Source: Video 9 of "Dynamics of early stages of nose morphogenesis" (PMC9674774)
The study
The author films living chicken embryos by time-lapse microscopy and measures tissue movements, to ask where the tissue that makes the nose comes from and what forces shape it.

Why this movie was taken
It views the head of an early embryo from the ventral side, at about the neurulation stages (the text cites it for roughly HH9-12). Early embryos were removed from the egg, rinsed and filmed on a flat Petri dish. No treatment is mentioned. Single panel, ordinary white light, magnification 4X, no staining or fluorescence, so grey levels are only optical contrast. Stated duration 8 h; no clock is visible in the frames shown and the frame interval is not given. Scale bar 250 µm. The arrow labelled "Notopore" (the paper's name for the apex of neural tube closure) and the dotted outline in the last frame are drawn annotations.

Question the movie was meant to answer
How do the shape and size of the head, including the brain, eye and presumptive nasal regions, change over this period, if at all?

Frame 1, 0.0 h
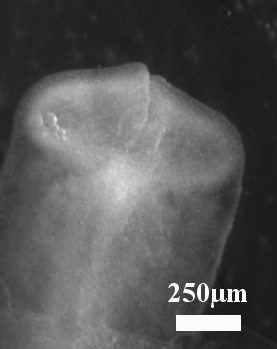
This is the head of a living chick embryo seen from below, at about the stage when the neural plate rolls into a tube. Its wall is a neuroepithelium covered by a thin surface ectoderm, with loose mesenchyme and the foregut behind and beneath. Known from other work, the neural folds bend and meet at the dorsal midline through apical constriction and ectodermal pushing, and the forebrain balloons sideways into optic vesicles. Ectoderm bordering the anterior neural folds later supplies the olfactory placodes. The film asks whether brain, eye and presumptive nasal regions change shape and size together as closure finishes.

At the start, the forebrain is already much wider than it is long, roughly 0.9 mm across, because the optic vesicles bulge to either side as broad rounded lobes. The folds do not yet form a smooth front: one projects slightly beyond the other, leaving a step at the rostral midline, and a sharp free edge runs back from it, with a shorter ridge on the opposite side. This probably marks the still-open anterior neuropore. The dense midline tissue behind it is probably the forebrain floor and foregut tip overlapping in projection. No nasal pit is visible, as expected this early.

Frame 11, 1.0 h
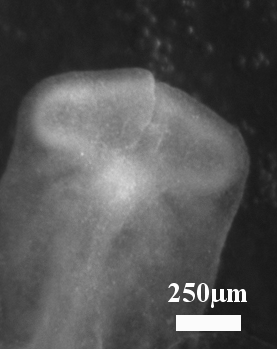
The forebrain changes little in overall size during this hour, but its optic vesicles become more sharply outlined. The head stays about 0.9 mm across, while the wall of one vesicle stands out as a continuous curved rim set inside the surface ectoderm, and its caudal side draws slightly forward, making the lobe narrower front to back. This probably reflects early narrowing behind the vesicle as the neuroepithelium reshapes by bending and cell rearrangement; a small tilt or focus change could also contribute.

The neural folds have not levelled: one still projects about 50 µm beyond its partner, so the midline mismatch persists. The small bump on the lower fold's rostral edge smooths out, and the free edge can now be followed further caudally, curving toward the short ridge opposite. Faint strands between them may be tissue contacts, but fusion is not shown. No olfactory thickening or pit is distinguishable, so vesicle shaping is so far clearer than any nasal change.

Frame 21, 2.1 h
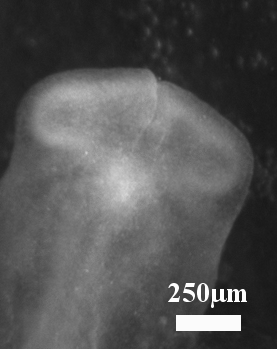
The optic vesicles keep pushing sideways while the head narrows behind them, so the forebrain is becoming more distinct from the head caudal to it. Its width rises by only about 20 to 25 µm, to just over 0.9 mm, gradually and mostly on the side of the less-projecting fold. There the vesicle's lateral contour becomes rounder and the flank behind it more concave; a shallower waist also appears on the other side. Evagination probably combines neuroepithelial rearrangement and proliferation with some lumen pressure, though slight tilting could add to so small a change.

Closure does not visibly advance. The folds' rostral mismatch persists at roughly 45 µm, and the overhanging fold's free edge straightens into a smooth line nearly parallel to the opposite ridge, without the space between them clearly narrowing. The faint strands noted earlier no longer bridge it, which weakens the idea that they were tissue contacts. The presumptive nasal ectoderm remains indistinguishable from the surrounding surface layer.

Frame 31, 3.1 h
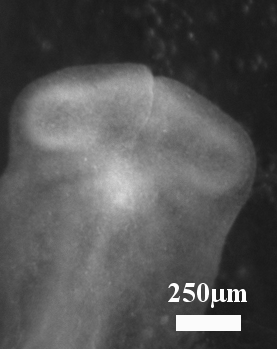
The forebrain widens faster than in the previous hour as both optic vesicles keep evaginating. Its width rises gradually by about 30 to 40 µm, to roughly 0.95 mm. The front of the head also swings slightly toward the projecting fold's side, which makes that vesicle look dominant; measured from the dense midline tissue, the two vesicles gain about equally, some 15 to 20 µm each. The neuroepithelial rim advances outward with its surface ectoderm, so the vesicles themselves extend rather than their covering lifting away. The front of the head moves about 20 µm away from the dense midline tissue. Rearrangement, proliferation and lumen pressure probably contribute, though slight flattening or tilt could too.

The folds advance together, so their roughly 50 µm mismatch persists. The overhanging edge shifts about 15 µm toward its own side, but its partner moves with it, so this is the swing and not one fold withdrawing from the other. The caudal stretch of the edge and the facing ridge fade, while the rostral stretch stays crisp, so a general loss of focus is unlikely. The two edges stay about 90 µm apart with a dark space between them, so the fading more likely reflects a change in their depth or shape, and closure remains unproven. No nasal thickening or pit is distinguishable.

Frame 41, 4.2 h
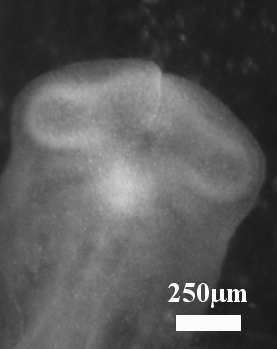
The optic vesicles are turning from broad bulges into stalked pouches, most clearly on the side of the less-projecting fold. There the tip extends steadily outward and slightly caudally, widening the forebrain by about 30 µm to roughly 0.98 mm. The vesicle's caudal wall indents near its base while its distal lumen rounds up, and the flank behind becomes more concave. This probably reflects neuroepithelial bending and rearrangement as the future optic stalk begins to narrow. The opposite vesicle barely extends, but its wall and lumen become better defined.

The overhanging fold's edge shifts gradually about 30 µm toward its partner's side, and the partner's rostral corner shifts with it. The dense midline tissue moves less than 10 µm, and the roughly 50 µm step remains, so the front of the head is swinging back rather than demonstrably closing. The dark space between the caudal parts of the fold edges, present since the start, now stands out as a hollow, while the ridge facing it stays faint. It keeps its width of about 90 to 100 µm, so its margins have not come together here. It is probably the open neuropore or the forebrain lumen seen through it. The nasal ectoderm still shows no distinct thickening or pit.

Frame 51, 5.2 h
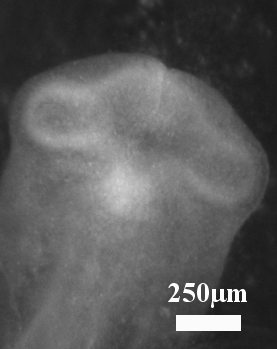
The folds at the rostral midline are settling into a more continuous front while the optic vesicles keep extending. The projecting fold's blunt corner rounds off steadily, so the abrupt step beside its partner becomes a shallow notch. The notch moves roughly 15 µm toward the partner's side and as much forward, and the front of the head advances about 20 µm. The free edge also fades from its caudal end, leaving a shorter line. This may reflect the folds being pressed together rostrally, but fusion isn't resolved.

The forebrain widens to about 1.0 mm, shared between both sides, more slowly than in the preceding two hours. The ridge that faced the free edge across the midline hollow disappears, and the hollow broadens into the dark interior of the vesicle on the less-projecting side. The hollow's two margins faded without having moved toward each other. The hollow therefore now reads as forebrain lumen continuous with the optic vesicle, but the frames cannot tell whether a roof has sealed over it or the opening has merely lost its visible rim. The presumptive nasal ectoderm still shows no distinct thickening or pit.

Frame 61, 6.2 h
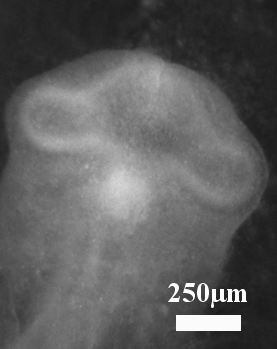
The projecting fold's partner is now catching up, so the rostral midline is becoming one nearly continuous front. Its forward contour advances by roughly 20 to 25 µm, against about 12 to 15 µm for the projecting fold, and the notch shrinks gradually to a faint kink. The free edge briefly shows further caudally, then fades again from its caudal end and is shorter than before. That brief return means some of the fading is focus or contrast, while the levelling of the outer contour independently suggests that the folds meet rostrally. Contact there is plausible; the edge itself persists, so sealing and fusion remain unresolved.

Lateral growth slows: the forebrain gains only about 15 µm, to just over 1.0 mm, nearly all on the projecting fold's side. That vesicle's lumen lengthens toward the midline and its caudal wall becomes a continuous band, while the midline hollow broadens. This favours one lumen shared by forebrain and both vesicles, with pressure probably helping to round the front. No nasal thickening or pit is distinguishable.

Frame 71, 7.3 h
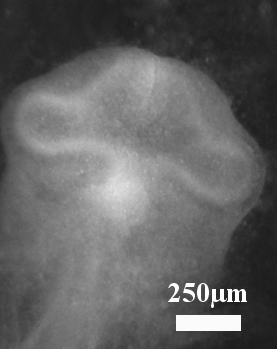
The forebrain has almost stopped widening, and it is now dividing more clearly into a midline chamber and two stalked optic vesicles. Its width stays at about 1.0 mm. Both vesicle tips and the dense midline tissue shift roughly 5 to 15 µm toward the projecting fold's side, and the front of the head swings about 30 µm the same way, so the head is turning by about two degrees rather than growing sideways. The midline front still moves about 20 µm further from the dense tissue. On the projecting fold's side the vesicle's rostral wall gradually dips inward near its base, sharpening the bend between vesicle and midline forebrain. Both caudal walls can be followed further medially, toward the front of the dense tissue, probably marking the bases of the future stalks and the forebrain floor.

The partner fold advances by roughly 15 to 20 µm, but a shallow notch remains. The free edge becomes traceable further caudally again, so its earlier shortening was weak evidence for sealing; fusion stays unproven. A darker wedge between surface ectoderm and neuroepithelium widens beside both rostral bends, most on the projecting fold's side. Mesenchyme, matrix or fluid could fill it; no placodal thickening or pit is distinguishable.

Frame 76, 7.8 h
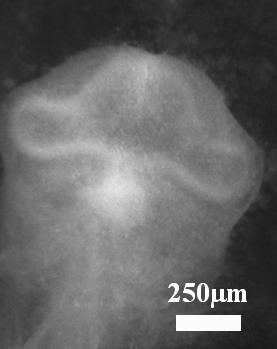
The forebrain holds its size during this last half hour while its three chambers stay distinct. The distance between the two vesicle tips barely changes, although both tips and the dense midline tissue shift roughly 10 to 25 µm toward the projecting fold's side. One vesicle drops caudally as the other rises, so most of this movement is a slight turn of the whole head, not evagination. On the projecting fold's side, the rostral bend between vesicle and midline forebrain stays sharp, and the opposite vesicle's rostral wall shows a little more clearly. This supports continued shaping of the stalk bases without measurable lateral growth, probably by local neuroepithelial bending.

The partner fold sits slightly further forward, but the turn alone could explain that. The notch and free edge remain, so sealing is still unproven. The darker wedge between ectoderm and neuroepithelium persists beside the bend, showing that the two layers are separated or differ in thickness there. No placodal thickening or pit has appeared, so any nasal territory remains morphologically undefined.

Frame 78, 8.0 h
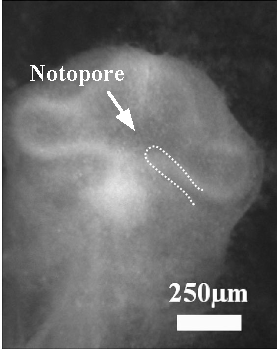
The embryo adds no new evidence here: the closing view shows the same moment as the previous one with labels drawn on it, so its stillness says nothing about growth. The forebrain therefore ends about 15% wider than it began, at roughly 1.0 mm against 0.88 mm. Most of that widening came between about 1.5 and 5 h; stalk-base shaping and a slower forward advance of the midline continued after it.

The arrow places the notopore, the author's apex of neural tube closure, at the midline hollow ahead of the dense tissue. That is where the dark space between the fold edges has lain since the start, so it fits the neuropore, with the forebrain lumen probably seen through or behind it. Its margins faded without approaching each other, so the moment of closure cannot be read here.

The dotted outline probably marks the presumptive nasal territory. In the author's companion ventral film of another embryo a similar outline is labelled "nasal hairpin", and the legend for this film puts the nasal territory below the eye capsule. Here the outline runs roughly 0.25 to 0.3 mm beside the vesicle of the less-projecting fold's side and overlaps the band I took for its caudal wall; this projection cannot separate an ectodermal fold from that neuroepithelium. In fate-mapping work, prospective olfactory cells at HH10 to 11 lie bilaterally in head ectoderm outside the neural tube [PMC4330794]. No placode or pit becomes visible.

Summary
The chick forebrain is a neuroepithelial sac beneath thin surface ectoderm; its walls bend outward into optic vesicles while the neural folds meet at the midline. From 0 to 2 h, the forebrain stayed near 0.9 mm wide, the head narrowed behind the vesicles, and one fold projected about 50 µm beyond its partner, with a dark gap about 90 µm wide between the caudal parts of the fold edges. From about 2 to 5 h, the vesicles evaginated fastest, widening the forebrain to about 1.0 mm and becoming pouches with distinct walls and lumens; meanwhile the rims of the gap faded without approaching each other. From about 4 to 6 h, the rostral step shrank to a shallow notch as both folds advanced. After 6 h, width nearly stopped changing, while bends at the vesicle bases separated a midline chamber from two stalked vesicles and the head turned slightly. Neuroepithelial rearrangement, proliferation and lumen pressure probably drove this, but none was measured. The levelling front suggests the folds met rostrally, though fusion was never resolved. The final arrow places the notopore where the dark gap lay from the start.

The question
The movie answers this partly. The head and brain clearly change: the forebrain widens by about 15%, from 0.88 to 1.0 mm, and its front goes from stepped to rounded (0.0, 5.2 and 7.3 h). The eye rudiments change most in shape, from broad bulges to stalked vesicles (2.1, 5.2 and 7.3 h). The presumptive nasal regions are answered poorly. The final dotted outline, beside the caudal wall of one vesicle, probably marks the author's nasal hairpin, because a companion ventral film labels a similar outline that way. It overlaps the vesicle wall in projection and is drawn at one moment only, and no placode or pit appears, so nasal size over time cannot be measured. A flat view of one embryo, with some tilt and sway, cannot give depth or volume.

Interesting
First, the midline front advances about 0.12 mm from the dense midline tissue between 2.1 and 7.3 h, at roughly 20 to 25 µm per hour, while separation of the vesicle tips slows from nearly 40 µm per hour before 4 h to a few µm per hour after 6 h. Growth may shift from lateral to rostral. I am moderately sure, since tilt could contribute; three-dimensional live imaging with nuclear tracking and division labelling would test it.

Second, the vesicles develop unequally: one extends sideways, the other points caudolaterally, and the initially mismatched folds nearly level. The companion ventral film starts with a similar step on the opposite side, so the mismatch is not unique to this embryo. It could bias vesicle direction, or both could reflect a twisted head on the dish. The asymmetry is clear, its cause uncertain; compare several embryos, including ones filmed in ovo.

Third, a darker wedge opens between ectoderm and neuroepithelium beside the vesicles' rostral bends, visible on one side by about 4 h and on both by 7 h. Mesenchyme, matrix or fluid could fill it, locally uncoupling the layers. The wedge is fairly certain, its meaning speculative, and it lies rostral to the outlined nasal hairpin. Sections stained for laminin, neural crest and placode markers such as Dlx5, plus ectodermal fate mapping of both places, would test which holds the olfactory precursors.

